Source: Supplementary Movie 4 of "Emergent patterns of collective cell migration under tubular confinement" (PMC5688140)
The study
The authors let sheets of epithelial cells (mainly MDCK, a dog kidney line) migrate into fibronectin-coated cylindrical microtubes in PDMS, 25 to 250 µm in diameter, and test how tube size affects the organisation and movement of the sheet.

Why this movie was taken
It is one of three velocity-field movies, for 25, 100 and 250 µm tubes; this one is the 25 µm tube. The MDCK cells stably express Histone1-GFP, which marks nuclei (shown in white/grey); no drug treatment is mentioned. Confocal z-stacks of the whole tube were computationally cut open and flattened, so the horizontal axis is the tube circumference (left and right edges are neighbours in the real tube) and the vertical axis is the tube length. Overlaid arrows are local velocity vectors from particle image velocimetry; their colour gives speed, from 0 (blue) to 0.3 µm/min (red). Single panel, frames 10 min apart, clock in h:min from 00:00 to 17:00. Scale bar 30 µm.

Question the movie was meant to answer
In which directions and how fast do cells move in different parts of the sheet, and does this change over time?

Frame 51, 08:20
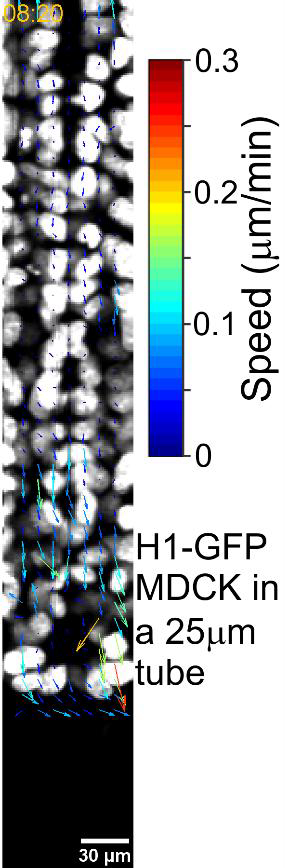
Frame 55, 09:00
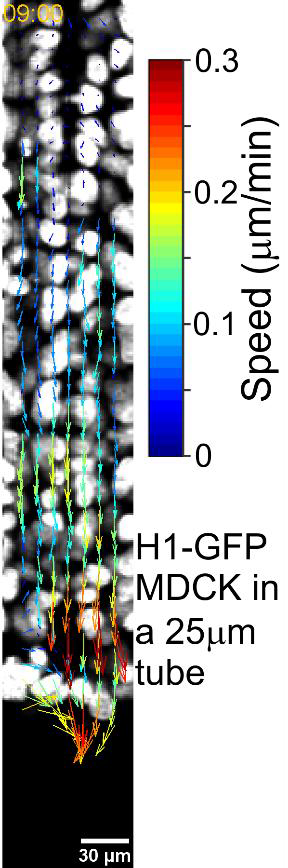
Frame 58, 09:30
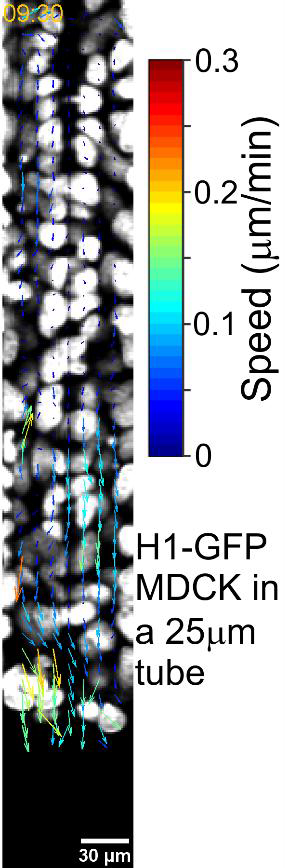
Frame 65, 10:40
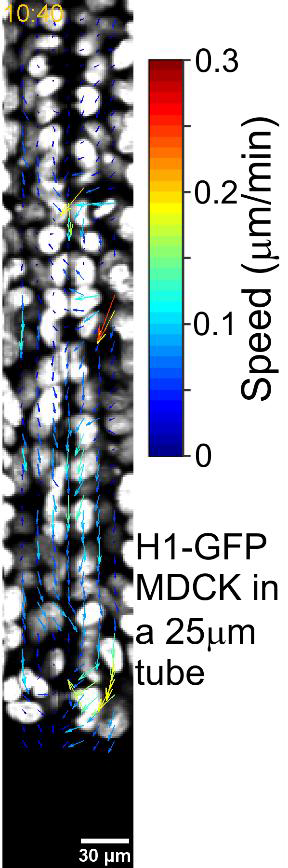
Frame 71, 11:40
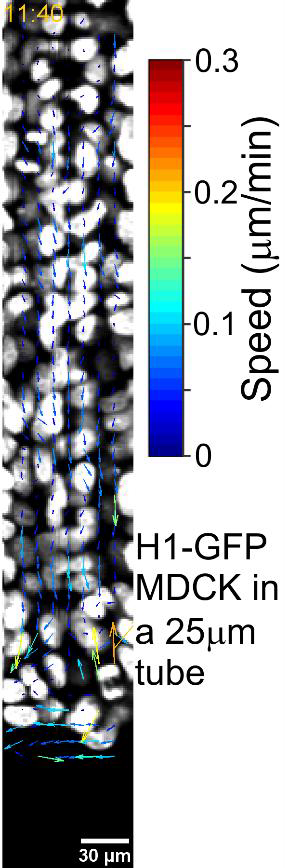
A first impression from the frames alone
A gap repeatedly opens behind the leading ring and is refilled, like an inchworm step. The frames show a nucleus-poor zone just behind the edge ring at about 06:40-08:40, around 10:10, and at about 14:00-16:00. Each time it shrinks when followers surge (about 09:00-09:30, by 11:10, and 16:30-17:00). The edge sometimes outran followers (09:00, 15:10), and followers sometimes outran the edge (09:20, 17:00). My inference is that this tube front advances by a relaxation cycle: the edge ring extends, the tissue behind it stretches, and followers then catch up. Neither steady pulling nor steady pushing would produce this. Cell bodies are unlabelled, so the gap may be spread cytoplasm rather than missing tissue.

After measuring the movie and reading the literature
A standing gap, not an inchworm cycle
In the one very narrow tube filmed, a band with few nuclei lies behind the front of the cell sheet from the first frame and waxes and wanes, but only one of three reported closures looks like a stretch followed by a clear catch-up, and the paper already reports pulsed motion in this movie.

The tests that would settle this were not run: tracking each ring and first-row nucleus, viewing depth sections, labelling membranes, or measuring a second 25 µm tube. Everything below concerns one tube, and all calls are spent.

In this tube a tight ring of nuclei leads the sheet, and a band with few nuclei follows. The first reader read the band's opening and closing as an inchworm step: ring extends, tissue stretches, followers catch up.

The band is real. Its emptiest 10 µm is 79% free of nuclei on average against 55% deeper in, and with a local threshold it is emptier than deep tissue in about 48 of 52 sampled frames. But it is there from frame 1, nearly empty until frame 19. It is not strictly fixed: it wanders between about 12 and 45 µm behind the front. One movie each at 100 and 250 µm lacks the averaged ring-then-void profile, though mild sparseness near the front occurs there too (69% and 57% of profiles).

The inchworm reading is not supported. Of the three closures reported, the band becomes emptier overall in one, despite a brief dip at frame 58, and less empty in two. Followers gain clearly on the front, by more than 2 µm, in one. In the 09:00 surge front, followers and rear all move about 15-17 µm. Across ten episodes the void changes in the predicted direction in four, the opposite in four, and two are near flat. A correlation of 0.32 (p=0.06) leans towards the reader, but uses an unreliable ring velocity. No rhythm was detected, by a test that missed an injected one and the paper's stated 60-80 min period. A cycle is therefore unproven, not excluded.

The paper already covers the pulsed motion. It describes contraction-relaxation, tug-of-war and halts for this movie and plots the surges in Fig. 5d. It shows plugged tips with a lumen behind, and leaders detaching in 15 of 17 mitomycin-treated 25 µm tubes. I did not open Fig. 4 or view the supplementary figures of tip structure.

My preferred cause is the plug-and-lumen tip with irregular nuclear rearrangement, about 40%. The paper's own density plot counts against it, placing the drop beyond 100 µm. A tension-bearing neck (20%), irregular packing and division (20%), an inchworm cycle (12%) and unrolling artefact (8%) remain. What is left as new is small: a persistent nucleus-poor band in one untreated tube, cause unknown.

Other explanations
1. Inchworm cycle as proposed, about 12%. For: 91-103 extends then catches up (1 of 3 reported closures with >2 µm gain); 4 of 10 episodes agree in sign; r=0.32, p=0.06; brief dip at frame 58. Against: 4 of 10 oppose, the largest mid-movie surge is near-uniform (15.3, 16.9, 14.9 µm) and the void then reaches 0.99, front +11.0 vs followers +0.1 in 36-52 left the void flat. Its decisive test, tracked ring-to-row distance, was not run.
2. Tension-bearing neck, precursor of detachment, about 20%. For: leaders detach in 15 of 17 mitomycin 25 µm tubes and 0 of 16 at 250 µm; blank gaps in Fig. 6g. Against: drug-treated; the blank gap in the plotted tube lies well behind its front; tension not measured here.
3. Irregular packing and divisions at a small front, about 20%. For: only a few nuclei fill the circumference, so single nuclei change the measure; a division is seen at frames 70-72. Against: the band is more persistent than chance packing suggests. Divisions were not counted.
4. Imaging of the unrolled shell, about 8% for the whole band. For: sudden nucleus and grey column at 64-65; uneven brightness. Against: the band moves with the front and survives a local threshold. It may explain single refills.

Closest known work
PMC5688140 (source; opened): the same movie, already read as contraction-relaxation with halts and tug-of-war; plugged tip and lumen; leader detachment in 15 of 17 mitomycin tubes. Left as new: only the measured nucleus-poor band in 1 untreated tube. Its ref. 12, cited for caterpillar-like MDCK motion on narrow strips, was not opened (searches 27, 35 did not return it). PMC12410839 (opened, passages): cells rupturing from the front of confined strands; shares confinement and leader separation, but cancer cells and permanent dissociation. PMC6398478 (search result only): MDCK monolayers detaching from alginate tube walls; radial, not behind a front. PMC9833664: not available.

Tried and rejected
Front defined as lowest occupied row: rejected, a debris speck set it until frame 17. First optical-flow run gave no output; the replacement recovered a 3-px test shift exactly, yet failed on the rotating, rearranging ring, so its ring velocity was dropped and front displacement used. Cycle test: negative but failed its positive control. Movies 1 and 8 rejected as replicates. Saturated display prevents using intensity as depth.

